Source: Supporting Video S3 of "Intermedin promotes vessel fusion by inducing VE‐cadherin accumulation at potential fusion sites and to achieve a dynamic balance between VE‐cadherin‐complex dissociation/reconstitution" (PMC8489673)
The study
The authors study intermedin (IMD), a peptide of the calcitonin family, in blood vessel growth, and how it affects the endothelial junction protein VE-cadherin (VEC). Part of the work follows VEC in cultured human umbilical vein endothelial cells (HUVECs) together with Rab4 or Rab11, small GTPases of membrane-protein recycling routes.

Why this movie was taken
To view VEC and a Rab protein together in living cells. HUVECs carry lentiviral mCherry-VEC (red) and an eGFP-Rab (green); overlap appears yellow. From the order in the text this should be wild-type Rab4 with IMD treatment, but the supplied caption gives only the video number, so the Rab and the treatment are not fully certain. Single panel between black side bars, inverted confocal microscope, one image every 15 s; many movie frames are repeats. White arrows, an ellipse and the text "start at 0'0"" are author annotations marking objects to follow. No scale bar is visible in the frames supplied.

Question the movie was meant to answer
How do the red and green vesicles behave over time in these cells?

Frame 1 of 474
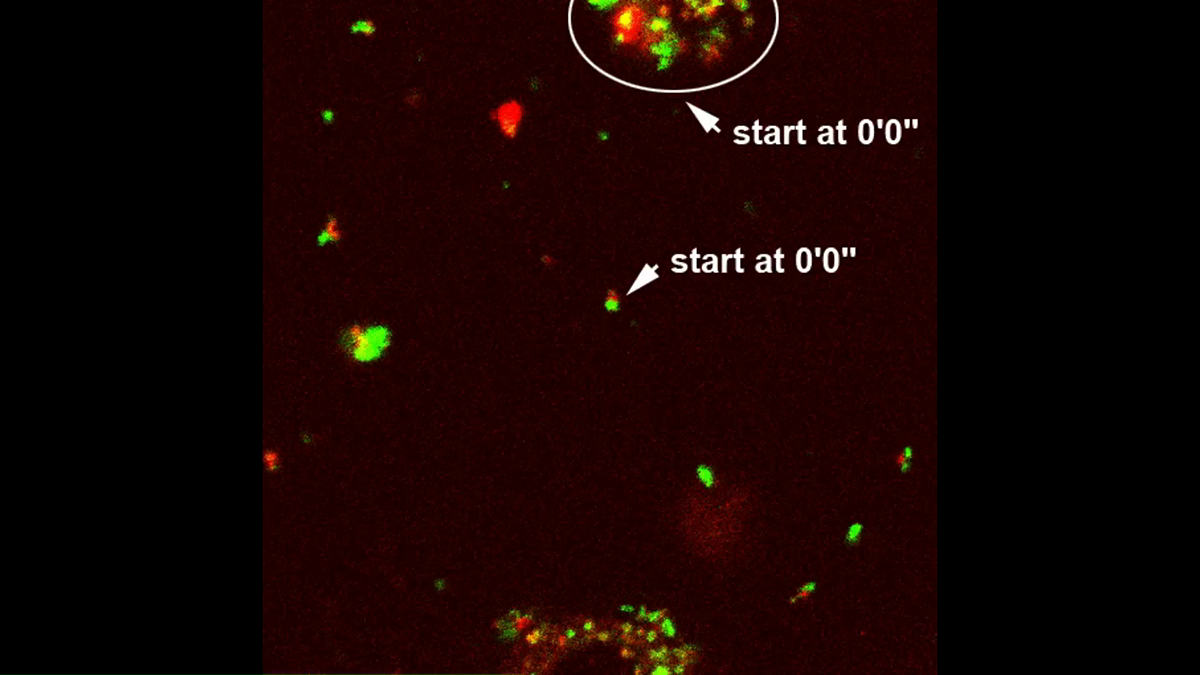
These HUVECs are sorting an adhesion protein through their endosomes. VE-cadherin (VEC) normally holds neighbouring endothelial cells together at their junctions, where p120-catenin slows its uptake. Once internalised, it reaches early endosomes, which either send it to lysosomes or return it to the membrane. Rab4 marks the fast return route from early endosomes, and Rab11 the slower one through perinuclear recycling endosomes. The eGFP-Rab here is probably Rab4 with IMD present, though neither is certain. The movie can test whether VEC and Rab carriers meet, stay together and travel, which would suggest VEC enters that route.

At the start, much of the visible VEC is already in vesicles, and no continuous junction line appears in this optical plane. Vesicles crowd into two clusters; one curves around an unlabelled space, probably a nucleus, as expected of perinuclear endosomes. Within both clusters some structures carry both markers, while others are mainly VEC or mainly Rab. Between them lie sparse peripheral carriers, several with VEC and Rab side by side, including the small arrowed pair. Such pairs could be touching vesicles or separate domains of one endosome; movement between channel scans could also offset the signals. One frame cannot show direction, fusion or delivery to the membrane.

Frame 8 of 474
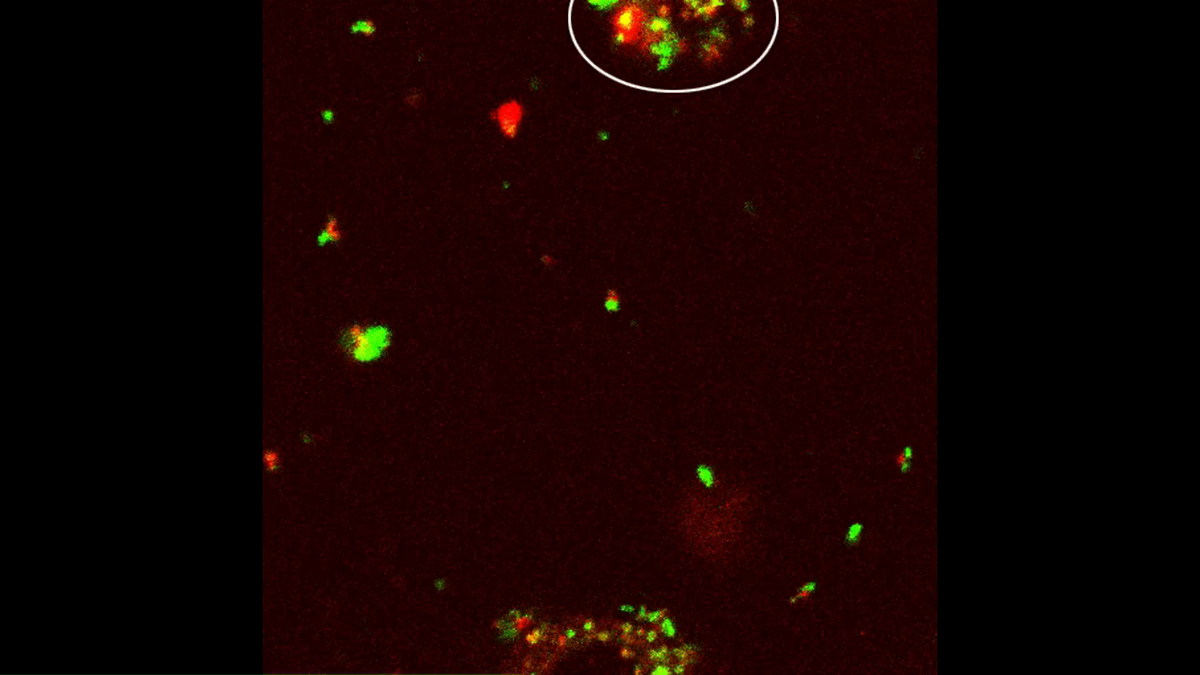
The VEC and Rab compartments show no visible change here: every vesicle, in both clusters and in the space between, keeps its position, shape and mix of markers, and the small VEC–Rab pair still sits side by side. Only the authors' pointers have gone. Because many movie frames repeat the same 15-second image, this is most likely one captured moment shown again, so the stillness cannot be read as anchored endosomes or stalled traffic. Nor does it show that the paired signals belong to one carrier, since a repeated image would keep even a chance contact intact.

In other cells, endosomes carried by microtubule motors can travel micrometres within seconds, so a genuinely new image would probably show at least some of these vesicles displaced. The useful test is still to come: if VEC and Rab move together through successive new images, a shared or tethered carrier becomes more likely; if they part, a passing contact or a sorting event would fit better.

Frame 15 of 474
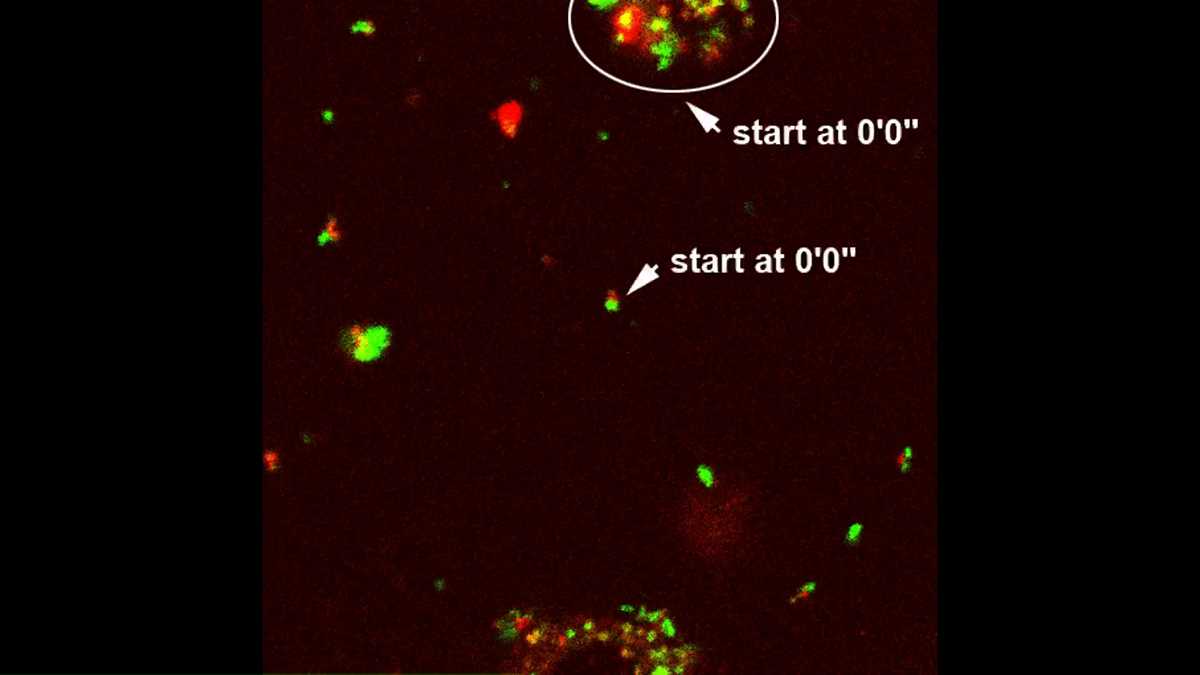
The VEC and Rab compartments have still not visibly changed: each vesicle in the two clusters and between them, down to the faintest Rab-positive specks, keeps its place, outline and marker mix. Even weak signals near background match, which living endosomes imaged afresh would hardly manage, so this is almost certainly the same captured moment held on screen. The returning labels, reading 0'0", fit that: no biological time has probably passed, and nothing can yet be said about speed, direction or exchange between carriers.

The labels do show which objects the authors chose to follow: the small VEC–Rab pair lying alone between the clusters, and the crowded group where both markers mix. The isolated pair should be the easier test of whether VEC and Rab travel together, because in the crowd neighbouring vesicles could overlap by chance.

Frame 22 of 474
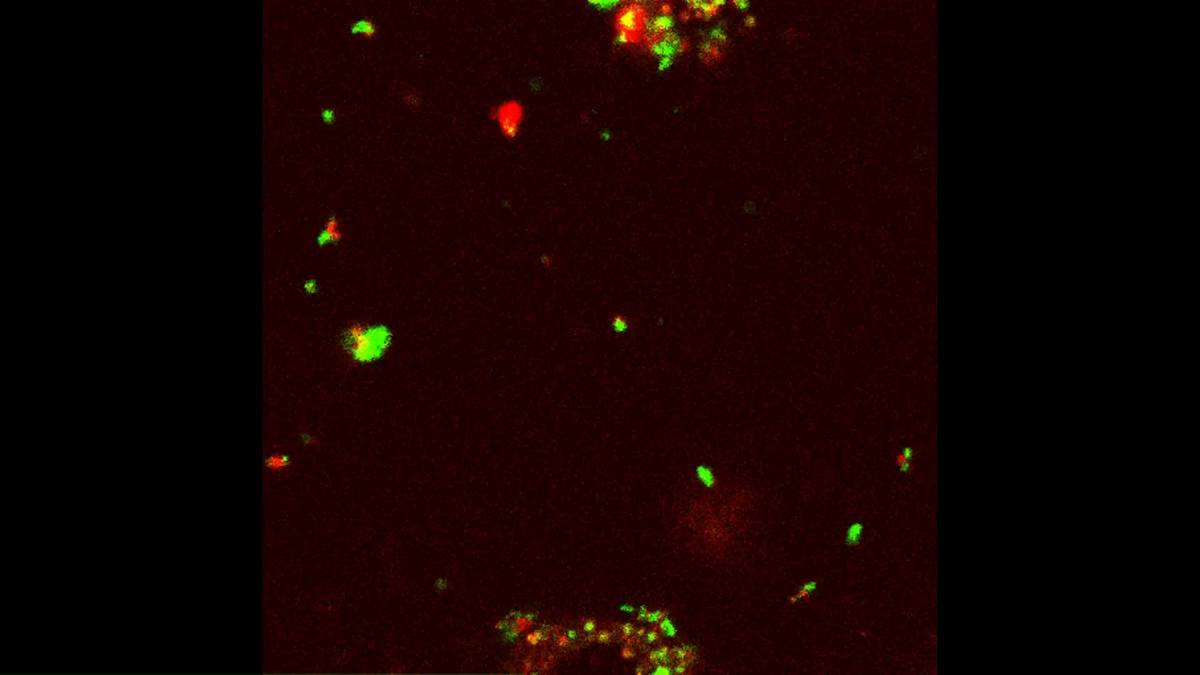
The small isolated VEC–Rab carrier has now moved as a unit: its two signals shifted together by roughly the pair's own length, away from the upper cluster, while most larger compartments stayed put, so this is not drift of the whole cell. Joint travel favours two domains of one endosome, or tethered vesicles, over chance contact, though one step cannot exclude coincidence. VEC now partly overlaps Rab instead of sitting beside it; the carrier may have turned or its cargo remixed, but motion between channel scans could do the same. A single step cannot distinguish microtubule transport from diffusion, and its destination is unknown.

Elsewhere, a small, mainly Rab-positive vesicle has appeared near the large mixed compartment, probably by moving into the optical plane. A VEC-rich vesicle at the edge of view, which already carried a faint Rab patch, now shows a brighter one on another side, as if the vesicle had turned. The clusters barely rearranged, consistent with larger endosomes being more confined than small carriers.

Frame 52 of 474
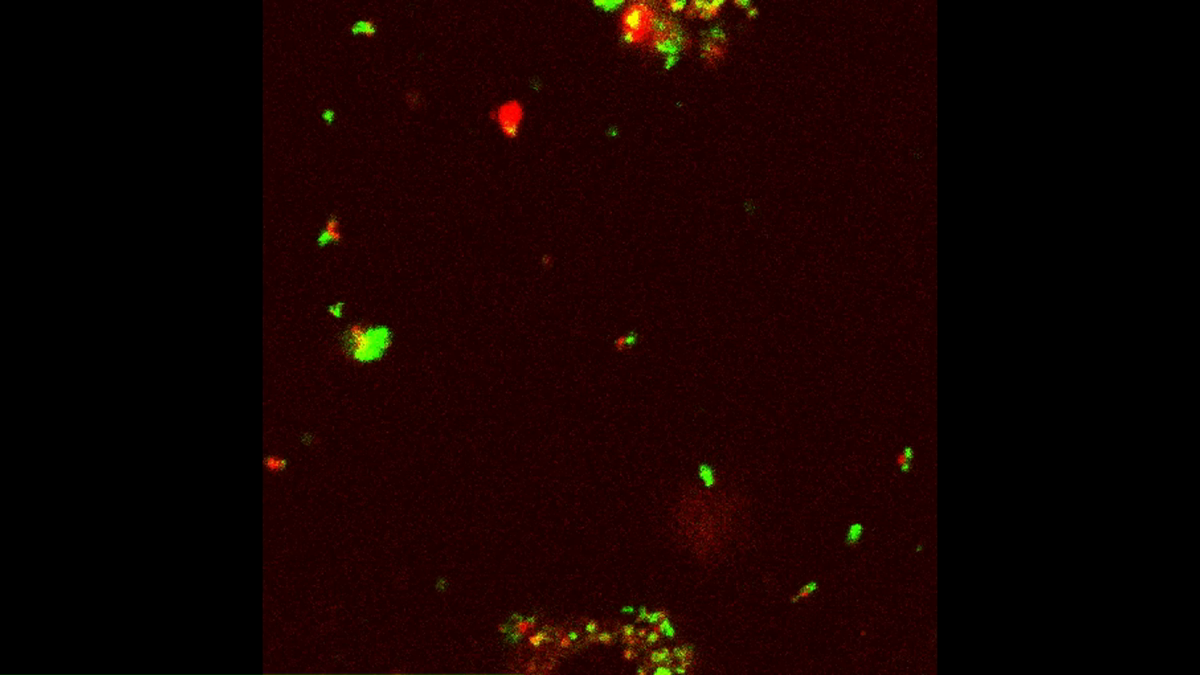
The small isolated carrier keeps VEC and Rab together through at least four new images, about a minute or more, while its markers change places: VEC starts above Rab, swings beneath it, then lies beside it with little overlap. A chance crossing would probably have separated by now, so one endosome with VEC-rich and Rab-rich domains, or tethered vesicles, fits better. Its smaller Rab signal in the latest image could reflect tilt out of the plane, and does not yet show sorting. The pair drifts farther from the upper cluster but with sideways and backward steps, which fits diffusion or brief opposing motor pulls better than steady transport.

A mainly Rab-positive vesicle near the large mixed compartment fades, disappears and returns closer to it, if it is the same vesicle, without visible fusion. Tiny Rab specks appear for single images, probably carriers too fast for 15-second sampling, while the larger compartments barely move.

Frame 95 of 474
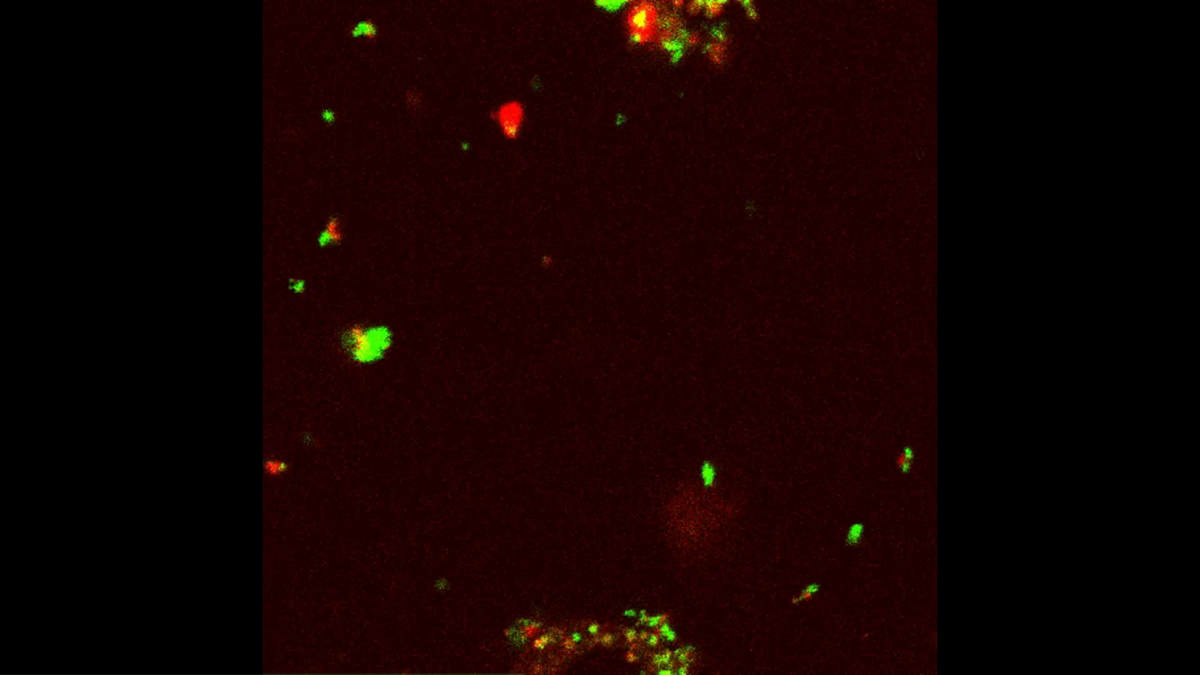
The small isolated VEC–Rab carrier has probably left the optical plane. Its sharp VEC and Rab signals are lost between two images, leaving a faint, blurred haze with VEC and a weaker trace of Rab at the same place. Over the next few images the haze moves mostly sideways toward the large mixed compartment, then slows and becomes hard to detect. If that haze is the same carrier, it is moving in depth as well as sideways, and its two markers still travel together. Their joint dimming fits a shared or tethered carrier, but shows neither delivery to the plasma membrane nor breakdown.

The VEC-rich vesicle at the edge of view gives stronger evidence of lasting association: its Rab patch shifts around the rim over about a minute and a half without detaching, as a Rab domain on a turning endosome would. The Rab vesicle beside the large mixed compartment vanishes and reappears farther away, if it is the same one, while that compartment stays unchanged, again giving no sign of fusion. The clusters make only slight internal rearrangements, so small carriers remain the mobile fraction.

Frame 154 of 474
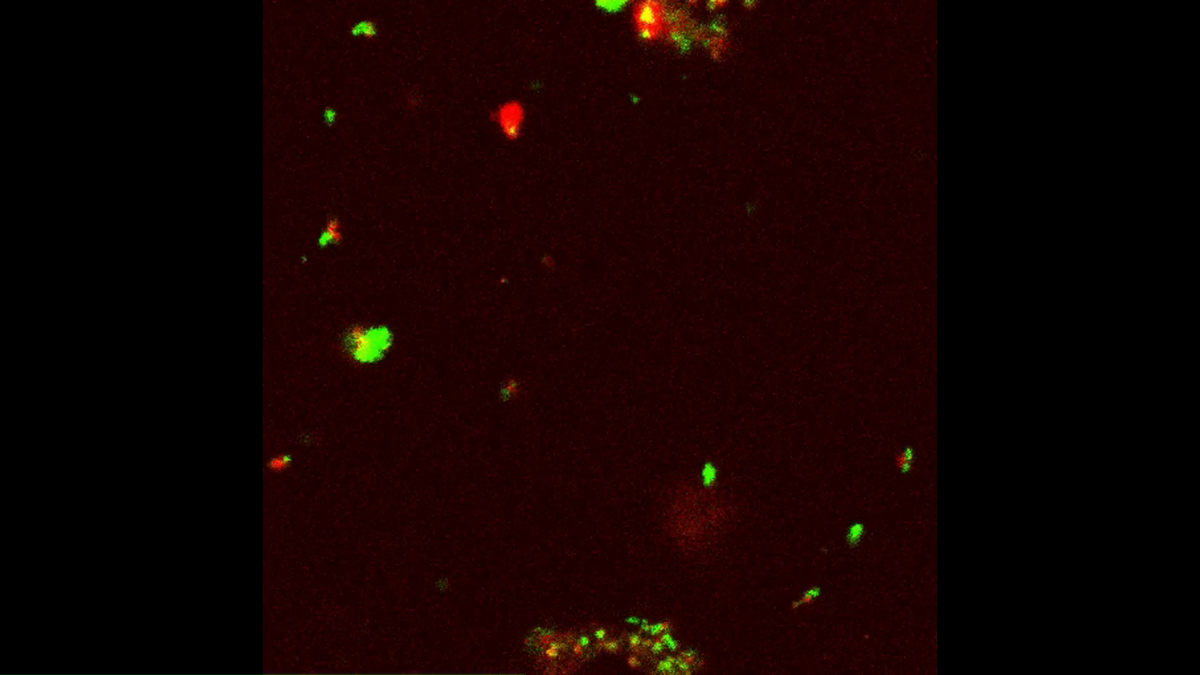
The isolated VEC-Rab carrier has probably returned to focus: after one image with almost no trace and three as a faint, mainly VEC haze, a sharp pair appears close by, Rab beside VEC. This strengthens the earlier reading of movement in depth and argues against delivery or breakdown, although a different carrier arriving cannot be excluded. It wanders back and forth for about a minute, its signals merging into one dim spot, separating into a bright pair and then dimming again. A tilting or defocusing endosome with two domains explains this better than repeated fusion and fission. The VEC-rich vesicle at the edge of view likewise keeps its shifting Rab patch.

The mainly Rab vesicle beside the large mixed compartment moves, shrinks and is lost from focus, without visible fusion. A small Rab vesicle below the upper cluster instead creeps steadily toward it. That could be slow motor transport, but both clusters also shift slightly, so local cytoplasmic movement may carry it.

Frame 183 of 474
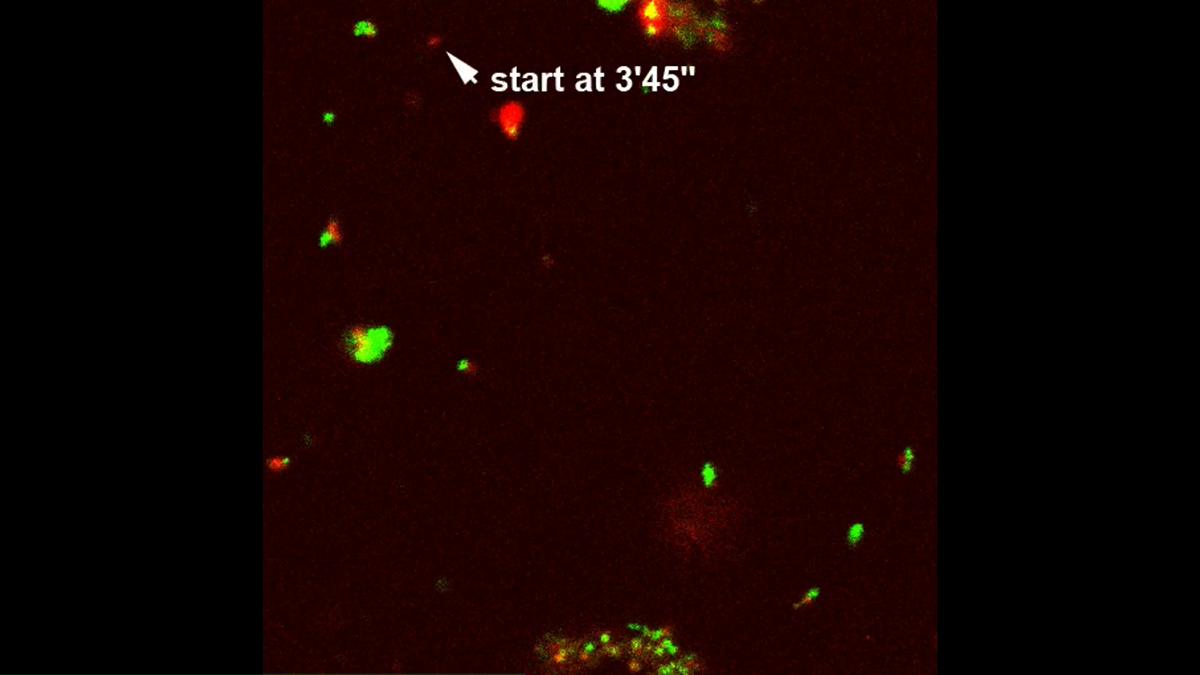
The isolated VEC–Rab carrier advances sideways toward the large mixed compartment over about the last three 15-second steps and is still well short of it. It first merges into one dim spot, then fades to a mainly VEC haze, and finally returns to focus with a strong Rab domain leading and VEC trailing. The haze bridges the sharp views along one path, so movement in depth explains the fading better than loss of Rab or delivery. The steps are no longer than those of its earlier wandering; only their shared direction suggests motor transport, so diffusion remains possible.

The authors' label, reading 3'45", marks a newly sharp, mainly VEC vesicle beyond the VEC-rich compartment; counting images at 15 seconds each puts this moment nearer 5'45", so its exact time is uncertain. A haze nearby one image earlier carries both VEC and Rab. If it is the same vesicle, it entered the optical plane already associated with Rab, of which only a trace now shows. The small Rab vesicle below the upper cluster keeps approaching, outpacing the cluster, but a fainter Rab vesicle nearby moves the same way, so a shared pull on that cytoplasm fits at least as well as motor transport.

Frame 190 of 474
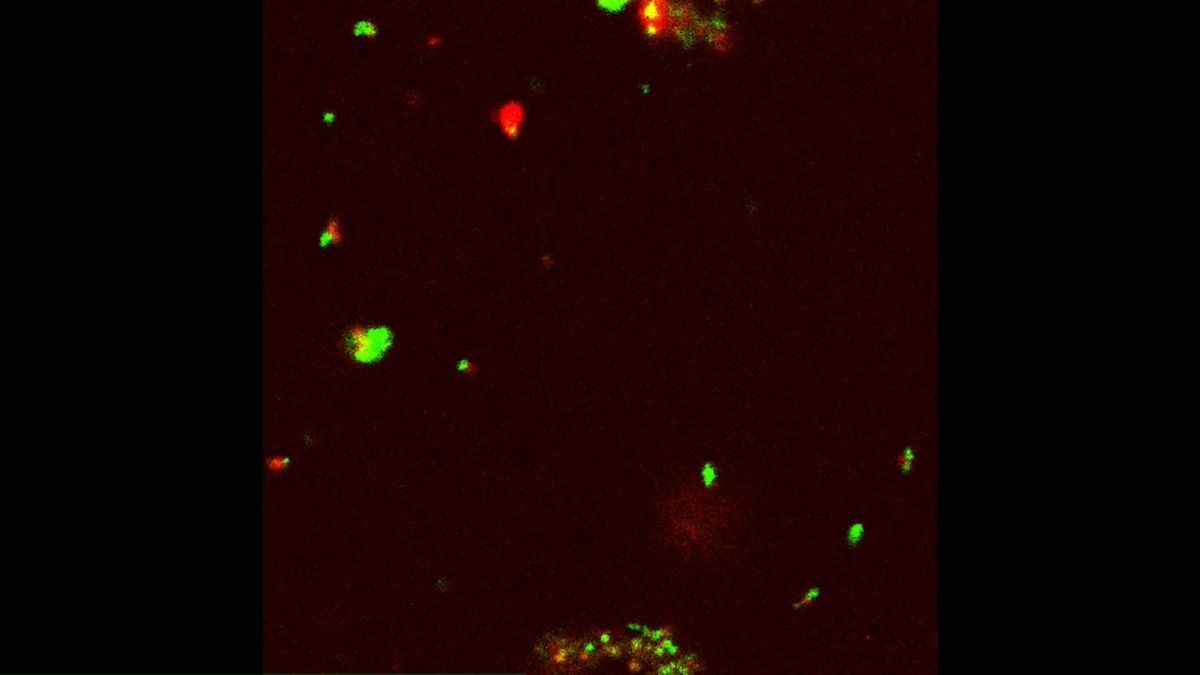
The VEC and Rab compartments do not visibly change here. Every vesicle keeps its place and marker mix, down to the faintest haze, so this is almost certainly the same labelled image held on screen with the label removed. The small VEC–Rab carrier's stillness short of the large mixed compartment is therefore not a pause in its run, and says nothing about docking or fusion.

Two Rab-positive structures are clear again where the lettering had covered them, at least in part. The small sharp one is the vesicle that has been creeping toward the upper cluster; the other is the faint haze beside the VEC-rich compartment, present before the label. Neither has just arrived or budded. The newly focused VEC vesicle shows at most a trace of Rab, so its Rab domain may be weak or lie mostly outside the optical plane. Later images can test whether Rab becomes clear and whether any such signal then travels with it.

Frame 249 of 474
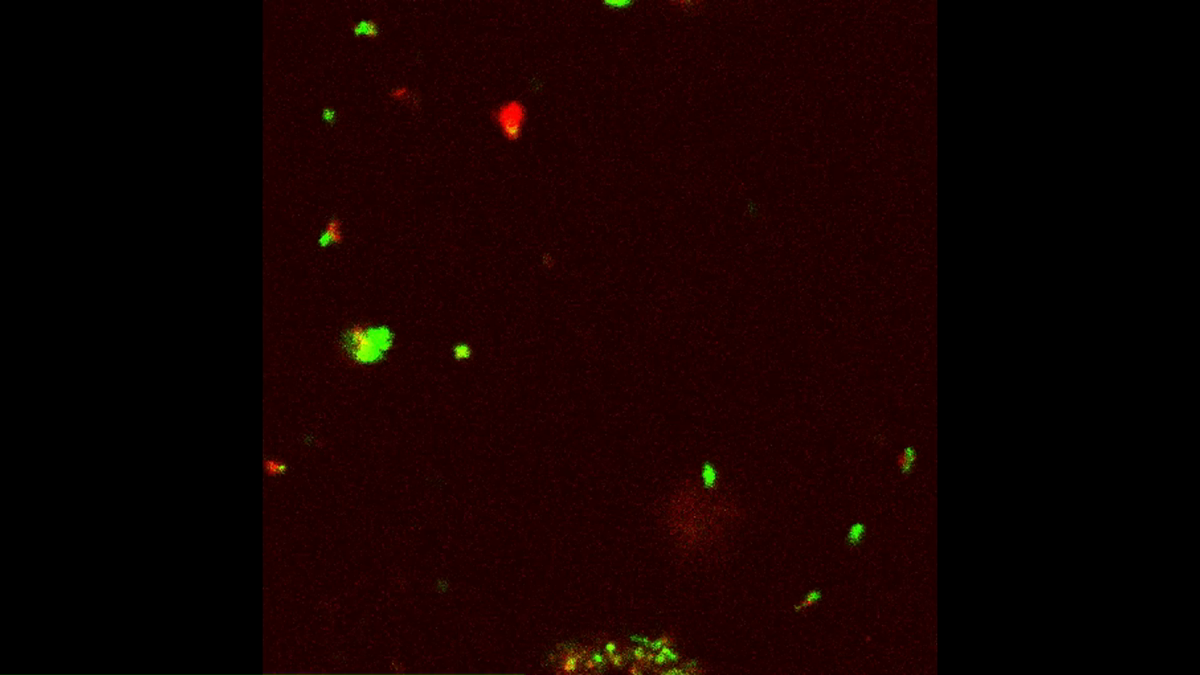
The marked VEC vesicle now shows a clear Rab signal, so at least some of its VEC lies in, or is tethered to, a Rab-positive endosome. As it moves away from the upper cluster it blurs, sharpens with Rab beside VEC, is nearly lost as both markers leave focus, and returns with both close together farther along. In the latest images VEC remains without clear Rab. Reappearance fits a Rab domain turning in and out of the plane, but repeated brief contacts or Rab loss remain possible.

The isolated VEC–Rab carrier has stopped advancing on the large mixed compartment, so its earlier run was brief and no docking is visible. Its separate signals merge into one compact, Rab-strong spot, through tilt or true mixing of domains, and its steps shrink to a small jitter.

The upper cluster, which had only crept, lurches outward in a single 15-second step and has largely left view an image or two later, while nearby peripheral vesicles hold still. Two small Rab vesicles below it speed up over the preceding images in the same direction; the brighter one moves faster than the cluster and is lost near it, without visible fusion. This suggests a local pull or recoil, perhaps of a retracting cell region, rather than stage drift or separate motor runs.

